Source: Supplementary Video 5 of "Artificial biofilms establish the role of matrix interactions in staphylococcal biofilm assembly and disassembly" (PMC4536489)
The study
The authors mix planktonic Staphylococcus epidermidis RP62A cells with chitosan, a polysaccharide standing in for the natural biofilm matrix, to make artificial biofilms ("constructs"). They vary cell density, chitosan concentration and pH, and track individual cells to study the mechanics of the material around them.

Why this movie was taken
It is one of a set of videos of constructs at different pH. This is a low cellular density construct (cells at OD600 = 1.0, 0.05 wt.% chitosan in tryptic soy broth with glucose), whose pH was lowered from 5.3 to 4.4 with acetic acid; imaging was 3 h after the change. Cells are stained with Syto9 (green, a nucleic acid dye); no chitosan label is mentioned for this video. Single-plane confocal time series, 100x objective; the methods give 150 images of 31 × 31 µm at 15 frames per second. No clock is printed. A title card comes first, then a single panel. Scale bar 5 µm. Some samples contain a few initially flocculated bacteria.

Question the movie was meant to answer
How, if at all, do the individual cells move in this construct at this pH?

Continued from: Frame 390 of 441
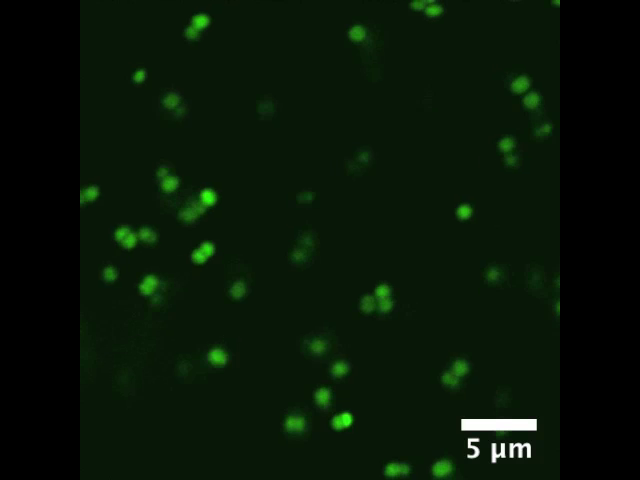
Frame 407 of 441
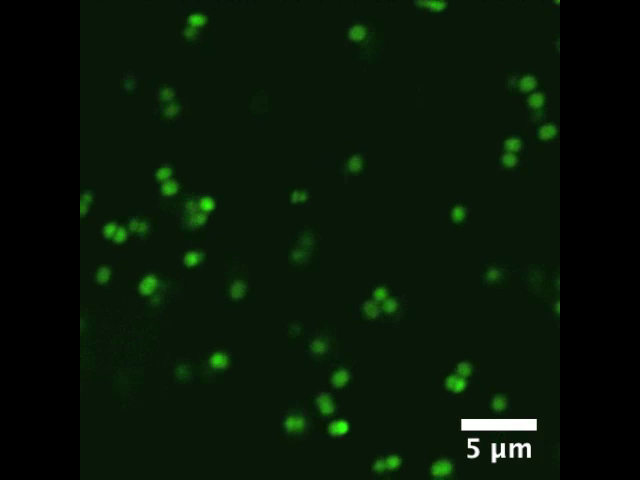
The free staphylococci keep tumbling, and the two close doublets on the left now look more like a linked unit. Both move about 0.8 µm in roughly the same direction over about 0.6 s (if playback is near real time), with their centres staying about 1.5-1.6 µm apart. The right-hand doublet changes its angle, sharpens and then fades on its own, so any link must be slack. The evidence remains modest, because two nearby units shift the same way; small-scale fluid coupling or chance could also explain it. A broad current is unlikely, since cells elsewhere head downward or to the other side.

In the cluster, the row widens back into a compact, partly blurred group, which suits either a flexible link or tilting. The pair beneath it tips nearly end-on, while the lower-right trio resolves its side-by-side cells. A lone coccus near that trio comes into focus. The centre-right trio turns slightly but stays joined.

The sharp pair, dim pair and several singles remain fixed.

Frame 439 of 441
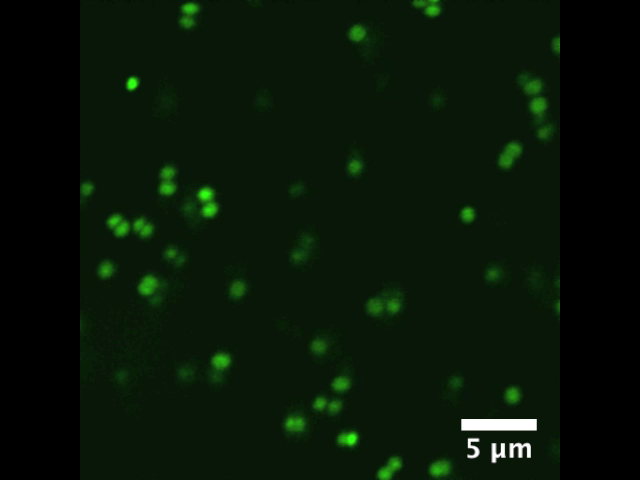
The free staphylococci end the movie as they began it, diffusing and tumbling as small joined units. The centre-right trio tips through depth: its upper cell blurs while the other two stay about 1.2 µm apart, as expected for a rigid group turning about their shared axis. The lower-right trio nearly vanishes within a few frames, its side-by-side cells first, so it probably tilts and leaves the plane. A pair in the lower centre opens and turns sideways.

The two doublets on the left remain about 1.6 µm apart, and the right one sharpens, which modestly strengthens the case for a slack link. The small coccus at the upper left flickers, then returns unusually bright, so I dismissed its stronger Syto9 staining too readily.

The sharp pair, dim pair and several singles never move appreciably. At pH 4.4, then, chitosan leaves most units free, without a spanning network; a minority is held locally, by glass or polymer.

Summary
Staphylococcus epidermidis cannot swim, so these cocci report on the material around them through thermal motion. No cells are visible behind the title card until about frame 121. From there to frame 439 (150 images, about ten seconds), they appear as singles, pairs and small groups without a network of touching cells. Most units shift in unrelated directions, reverse their turns and pass in and out of focus. Free units move about 0.5 µm r.m.s. in 0.4 s and 0.7 µm in one second, growing as free diffusion should for at least three seconds, with a diffusion coefficient near 0.13 µm²/s. Pairs and the compact trio turn as joined units, probably held by unsplit walls or short polymer bridges. About a sixth of the detected cells, including a sharp pair, a dim pair and several others, keep their place within about 0.1 µm throughout.

The authors say acid begins to dissolve chitosan that is unstable at pH 5.3. That fits weak bridging, as would neutralised wall carboxylates, but the movie shows only motion, not chitosan. Nor does it show the acid response, which came hours earlier.

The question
Most cells move by thermal diffusion, both sliding and tumbling, often as pairs or small clumps. Frames 121, 232, 334 and 439 show their rearrangement; frames 219-251 and 281-302 show turning and independent headings, and no clear common drift emerges. A minority stays fixed across all four frames.

Two companion movies bracket this one. At pH 5.3 and the same chitosan concentration (Video 3), practically every cell is fixed. Without chitosan (Video 1, much denser), cells take similar short-time steps, although the image pattern loses its memory somewhat faster (half in about 0.33 s against 0.44 s here). The low-density construct at pH 4.4 therefore behaves much like free cells. My "water-like" was too strong: sliding is about three times slower than estimated for an isolated coccus or pair in water and turning about half as fast, but wall drag and clumping could cause this. Videos 3 and 5 are separate fields, so the link to acidification rests on the comparison, not on watching cells come loose.

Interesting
First, fixed cells sit among moving ones. I am confident they are held, and glass now looks likelier than chitosan: the chitosan-free movie also has fixed cells, about an eighth of those detected, many in clumps. One bright pair near the bottom edge is intermediate, wandering only a few tenths of a micrometre around one spot as if on a short tether. Labelled chitosan, passivated glass and z-stacks would separate these causes.

Second, joined units differ in stiffness. The compact trio stays rigid, whereas the left-hand cluster changes shape. Two doublets on the left, clear from about frame 310, stay 1.0-1.7 µm apart to the end, and a blur accompanies the first of them from the start; at the measured diffusion rate two free units should separate by about 3 µm. This could distinguish unsplit walls from slack polymer links. Moderate confidence for both the trio and the doublets' link, low for its being chitosan; wall staining, chitosanase and three-dimensional tracking would test it.

Third, the modest net travel of the right-hand group (about 0.5 µm) and the compact trio (just under 2 µm) does not need soft confinement, because free diffusion at the measured rate gives about 2 µm in ten seconds. Spread does seem to slow beyond about five seconds, but too few cells stay in view that long to rely on it. Low confidence; longer three-dimensional tracks would decide.

